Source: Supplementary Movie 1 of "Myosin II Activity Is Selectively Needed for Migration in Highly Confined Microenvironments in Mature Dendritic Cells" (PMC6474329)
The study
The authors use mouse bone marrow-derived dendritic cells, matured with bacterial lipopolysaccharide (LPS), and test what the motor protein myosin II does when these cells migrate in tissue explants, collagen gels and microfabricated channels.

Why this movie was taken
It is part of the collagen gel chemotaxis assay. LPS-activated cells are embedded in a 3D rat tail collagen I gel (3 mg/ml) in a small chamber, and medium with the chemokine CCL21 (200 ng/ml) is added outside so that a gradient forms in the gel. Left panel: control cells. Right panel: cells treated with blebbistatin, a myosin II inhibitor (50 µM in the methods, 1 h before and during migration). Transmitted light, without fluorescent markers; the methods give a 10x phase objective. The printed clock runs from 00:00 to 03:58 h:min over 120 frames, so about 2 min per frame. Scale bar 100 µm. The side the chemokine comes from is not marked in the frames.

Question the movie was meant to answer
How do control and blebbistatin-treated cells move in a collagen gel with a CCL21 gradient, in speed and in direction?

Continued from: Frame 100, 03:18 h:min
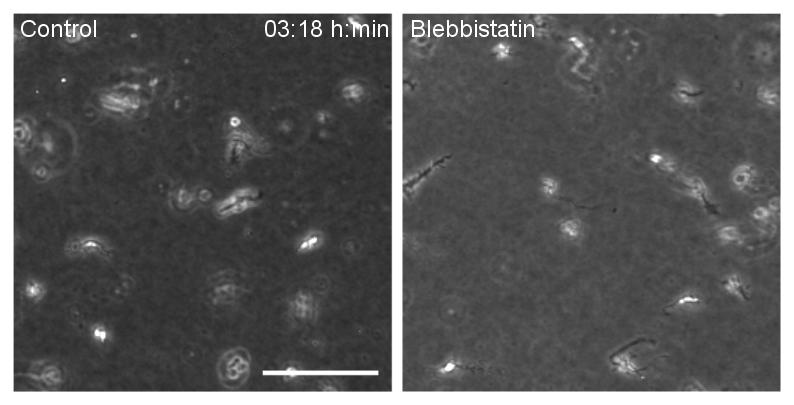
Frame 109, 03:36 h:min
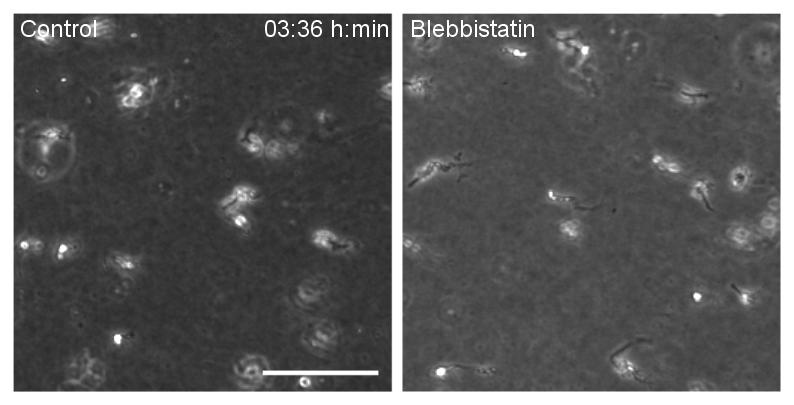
The control dendritic cells are still renewing fronts and bringing whole bodies after them. One cell compacts by 03:24–03:28, then builds a new leading process by 03:30 and ends about 20 µm ahead, consistent with myosin II-driven recovery before new actin protrusion. A bent cell gains about 35 µm along the shared heading and uncovers a small ring behind it; a ring has lain at almost the same place since about 02:16, so it is probably that old remnant rather than a piece this cell shed. A neighbour covers over 40 µm steeply across that heading, so guidance remains a bias. The earlier bright ring elongates at 03:20 and travels nearly 30 µm alongside another cell, making my stationary-remnant explanation unlikely.

In blebbistatin, the cell entering the field brings its body into view while its straight front bends and branches along the shared heading, advancing about 15–20 µm. Steering and some rear movement therefore survive. Two others gain about 14 µm, but most gain under 10. The lower-left body slips slightly backward despite its long forward process, and the lowest branched cell stays put, arm extended: reach still exceeds travel.

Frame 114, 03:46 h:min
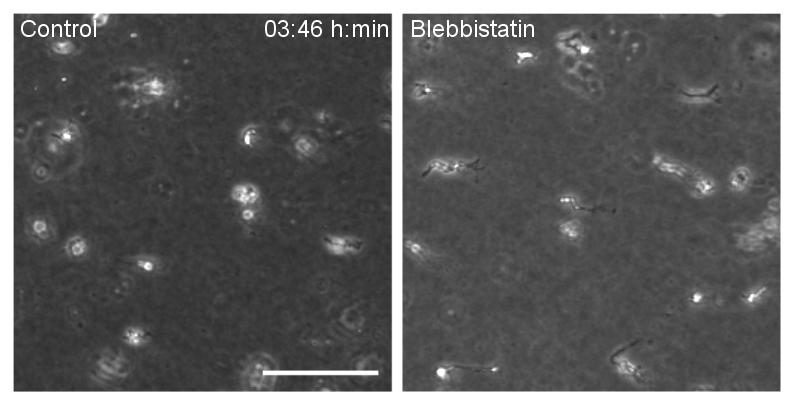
The control dendritic cells are again clearing rears and side processes within minutes, though not always to travel. The large cell, now V-shaped, loses its trailing arm between 03:38 and 03:42 and draws compact, gaining only about 6 µm; a small compact cell that had slipped beneath it stays close by. Just above it, another pushes a process across the shared heading by 03:40, then shortens it and rounds up by 03:46 almost in place, probably an exploratory front withdrawn with myosin II's help. Its partner separates and moves about 25 µm forward. A lower compact cell holds still behind a short forward process until 03:42, then advances about 14 µm by 03:46. Two blurred cells travel obliquely.

In blebbistatin, the recently entered cell keeps its rear nearly fixed until 03:42, then brings it forward about 10 µm. The long-process cell slides roughly 14 µm into its process, whose tip barely moves. Rear recovery therefore still yields forward travel in some cells. Yet the lower-left body stays put while its long process thins behind a bright tip, and the lowest branched body is unmoved.

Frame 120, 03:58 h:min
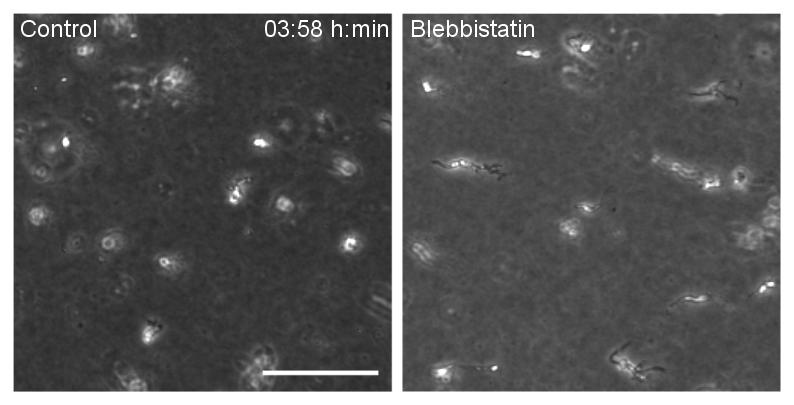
The control dendritic cells end as they began, turning shape change into whole-body travel mostly along one heading. A small compact cell pulls away from its larger neighbour from 03:48 and gains over 30 µm, staying short throughout, as expected if myosin II keeps its rear close behind the front. The neighbour raises a process obliquely, loses it by 03:52 and builds another by 03:58 with no forward gain, so probing does not guarantee progress. Others gain about 10–28 µm.

In blebbistatin, the long-process cell slides about 18 µm into its process, mostly after 03:50, drawing compact as the process disappears, about an hour and a half after the front first reached that far. More typically, an elongated cell extends its front about 20 µm while its body gains only 5–8, and the lowest branched cell grows a new forward process from an unmoved body.

Overall, in these fields, mobile inhibited cells travel at less than half the control speed with the same heading, so myosin II inhibition slows travel and rear recovery more than it disrupts steering. The unmarked CCL21 source and few trackable cells limit that conclusion.

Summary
Mature dendritic cells crawl through collagen by building actin-driven fronts and bringing the body and rear after them; CCL21, read through CCR7, is known from other work to bias the heading, and LPS-matured cells concentrate myosin II at the rear (PMC8487646). Control cells shared a heading by 00:20 and kept it, loosely, to 03:58. They repeatedly stretched, chose a front and drew compact, usually within minutes: a held tail was largely recovered between 01:10 and 01:14, another between 02:18 and 02:20. Mobile control cells typically gained 7–18 µm per 10 min, the fastest about 40–50 (02:00–02:20), though some cells barely moved.

Blebbistatin-treated cells still polarized, branched and extended long processes along the same heading, but mobile bodies usually gained only 3–10 µm per 10 min. Retraction was slowed or poorly converted into travel rather than abolished: a rear shortened about 45 µm by 01:06, and one body finally slid into the end of its long process by 03:58. This fits myosin II contraction coupling protrusion to whole-body movement, although neither contraction nor actin was visible.

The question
The movie answers this partly. For speed the answer is fairly clear: mobile control cells covered a median of about 14 µm per 10 min (66 tracks) and inhibited ones about 6 (34 tracks), a ratio near 2.4, and fewer inhibited cells moved at all. For direction, 95% of mobile control tracks and 94% of inhibited ones ended within 45° of the same heading, with oblique exceptions in both (for example 01:50 and 03:36 in controls). Steering therefore appears largely retained. The tracks are fragments, so one cell can count more than once. The CCL21 source is unmarked, there is no gradient-free control, cells leave focus, and each condition has one field. Chemotaxis itself is therefore inferred, not demonstrated.

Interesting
1. Blebbistatin may slow the choice between fronts. One inhibited cell kept its fork from about 01:10 to 01:48; a control cell dropped an arm within about 2 min (00:46–00:56), although a branched control cell kept several arms for over 10 min (01:28–01:44). Contraction or membrane tension could suppress losing arms. Low confidence. Test: time many forks with an actin reporter and graded myosin II inhibition.

2. One branched inhibited cell kept its body almost in place for the whole movie while renewing its arms. Its nucleus may be trapped in a small pore, or its rear may adhere. The immobility is clear; the cause is a guess. Test: label nucleus and collagen, vary pore size, block integrins.

3. In another inhibited cell, reach ran far ahead of travel: by about 02:26 a thin process lay some 75 µm ahead of the body, and the body closed the gap only by about 03:54–03:58. Actin may pioneer a path that the body, without full contraction, can follow only slowly. Moderate confidence in the sequence, low in the cause, because the far part is faint and out of focus. Test: 3D imaging with membrane, nuclear and collagen labels, with blebbistatin washed out while the process is extended.

